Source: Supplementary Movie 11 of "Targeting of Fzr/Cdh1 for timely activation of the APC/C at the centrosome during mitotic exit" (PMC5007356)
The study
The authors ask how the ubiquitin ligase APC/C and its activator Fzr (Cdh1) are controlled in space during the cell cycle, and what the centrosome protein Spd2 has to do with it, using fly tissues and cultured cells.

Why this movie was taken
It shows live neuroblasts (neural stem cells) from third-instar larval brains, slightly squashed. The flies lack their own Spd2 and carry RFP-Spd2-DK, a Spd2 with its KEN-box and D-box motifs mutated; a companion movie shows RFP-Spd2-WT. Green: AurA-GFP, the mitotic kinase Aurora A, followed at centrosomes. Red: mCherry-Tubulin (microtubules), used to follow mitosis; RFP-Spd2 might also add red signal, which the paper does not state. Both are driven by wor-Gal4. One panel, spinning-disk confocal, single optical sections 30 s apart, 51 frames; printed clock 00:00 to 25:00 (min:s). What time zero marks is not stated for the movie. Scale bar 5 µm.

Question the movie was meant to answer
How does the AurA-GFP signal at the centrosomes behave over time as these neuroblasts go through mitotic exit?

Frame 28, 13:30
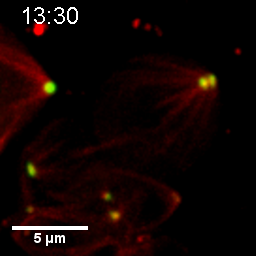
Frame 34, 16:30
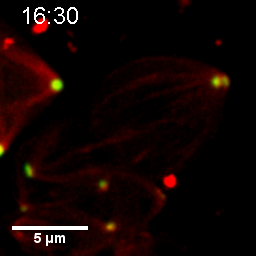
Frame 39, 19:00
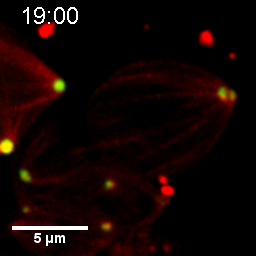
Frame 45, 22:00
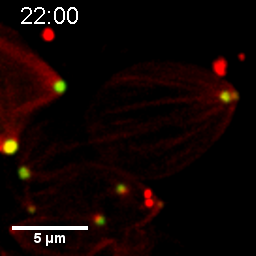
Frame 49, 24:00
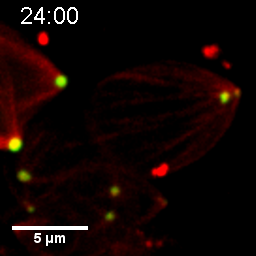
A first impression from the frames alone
The two neuroblast centrosome bodies diverge in AurA while less than 1 µm apart: one is stripped, the other recovers. Seen: the bodies are about equal in AurA at 12:00. The outer one then becomes mainly tubulin/RFP-Spd2 signal, while the inner one dims until about 18:00 and brightens again to 25:00. Established: in wild type the daughter centriole keeps activity and the mother sheds it, but normally with separation. Inference: both bodies share cytoplasm and the same Spd2-DK, so a cell-wide block of Fzr-dependent AurA destruction does not explain the difference. A local property of each body (retained scaffold, Polo or Centrobin status, an AurA activator) must set AurA occupancy. AurA loss also seems separable from loss of the red signal on the outer body.

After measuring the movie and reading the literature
Twin stem-cell centrosomes part ways in Aurora A
In one fly neural stem cell, the centrosome splits after division into two touching bodies, one losing Aurora A while the other dims and brightens again, which fits the already known asymmetry between the two centrosomes of these cells.

Limits first: this is one Spd2-DK neuroblast in a single optical section, with no centriole-age marker. The matched Spd2-WT movie does not show the pair.

Seen: the apical centrosome resolves into two touching bodies about 11-12 min after anaphase onset. They carry equal AurA-GFP at 12:00 (outer/inner 0.98); the ratio falls to 0.38 at 18:00 and 0.15 at 25:00, with centres 0.56-0.86 µm apart. The inner body dips from 16,300 to about 12,000 and returns to 18,000. By a matched disc the outer body loses AurA about three-fold while its red signal falls by about a third, noisily. Divergence is therefore more than noise, but some defocus is possible, and the inner recovery is less secure. The reference pole is clipped and dips briefly. Red mixes tubulin and RFP-Spd2, so it does not show that Spd2 scaffold stays.

Other movies: a resolved pair with one fading appears in 1 of 4 other AurA movies, AurA-deltaAb, where the weaker peak falls from 0.55 to 0.07 of the stronger, starting at 0.56 µm. Its brighter body is clipped, so recovery cannot be scored. In the control one spot survives an elongated centrosome and its peak rises from about 50 to 117, but no per-body ratio is measurable. In fzr RNAi lobes become unequal without separating. In Spd2-WT rescue all signal fades.

Inferred: the inner body is the daughter, which keeps pericentriolar material, and the outer is the mother, which sheds it. This is known neuroblast behaviour: Polo and Centrobin differ between centrioles already in mitosis (PMC7433902), and AurA was reported asymmetric between interphase centrosomes in control and Spd2-WT rescue, with the index also plotted for Spd2-DK (PMC10074082). A local property must plausibly set AurA occupancy; which one is untested. Nothing here argues against the source paper, which claims slower, less complete loss.

The source paper measures one apical value per time point. Figure 6e shows this cell's doublet at 15:00 without comment, 6f ends at 19:30, and Supplementary Figure 13 fits pooled means from 7 to 14 min.

What remains new is the live timing at under 1 µm, and a dip and rise, in one cell. It also warns that a pooled apical measurement can mix a shedding body with a retaining one.

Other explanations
(1) Outer body drifting out of focus: about 15%. For: single section; matched-disc green falls three-fold while red falls by about a third, cell edge moves. Against: unequal fall of the two colours, persistence over 13 min, a similar fading in Movie 9. (2) Inner recovery is focus or rotation: about 35% for this sub-claim. For: no z-stack; only 1 of 4 other movies shows a rise. Against: rise over about 7 min; control rise. (3) Bleaching or display scaling: under 5%; it cannot make two bodies diverge, and frames are distinct, but the reference pole is clipped and dips at f27-29. (4) Effect specific to Spd2-DK: about 10%. For: the matched Spd2-WT movie shows no pair. Against: Movie 9 has normal Spd2 and shows it, and AurA asymmetry is published for Spd2-WT. (5) Outer body is shed PCM without a centriole: about 10%; it is elongated, and untestable here. Rivals overlap and do not sum to one.

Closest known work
Nearest: PMC10074082 (opened in part; same laboratory, 2023): AurA, Spd2, Cnn and gamma-tubulin enriched on one of two interphase neuroblast centrosomes in control and Spd2-WT rescue; AurA index (AurA-GFP) plotted for WT and DK rescue, n=40 each. Spd2 and gamma-tubulin asymmetry reduced in Spd2-DK, Polo asymmetry kept; I did not find the AurA result for DK stated in the text read, nor view that figure. Left as new: only live timing of the divergence at under 1 µm and the dip and rise, in one DK cell. PMC7433902 (opened in part): Polo and Centrobin differ between centrioles already in mitosis, before separation; AurA not followed in passages read. PMC5007356 (source): pooled apical AurA.

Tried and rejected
Two-Gaussian fits before frame 23 and in control Movie 7 are degenerate; the faint second peaks in control (0.08-0.12 of maximum) are near noise and not counted. Frame 50 of Movie 7 drops out of focus. Recovery in Movie 9 cannot be scored: the brighter body is clipped, and its total drifts from about 24,000 to 17,000-18,000. Fzr RNAi total falls from 13,700 to 9,600 with a roughly flat peak, 178 to 174 (minimum 133). Trackers for the second left pole and lower centrosomes failed or drifted and were dropped; the GMC centrosome stays unresolved. Spd2-WT Movie 10 was searched for the pair without success. Red as proof of retained Spd2 was rejected: it mixes tubulin and Spd2.

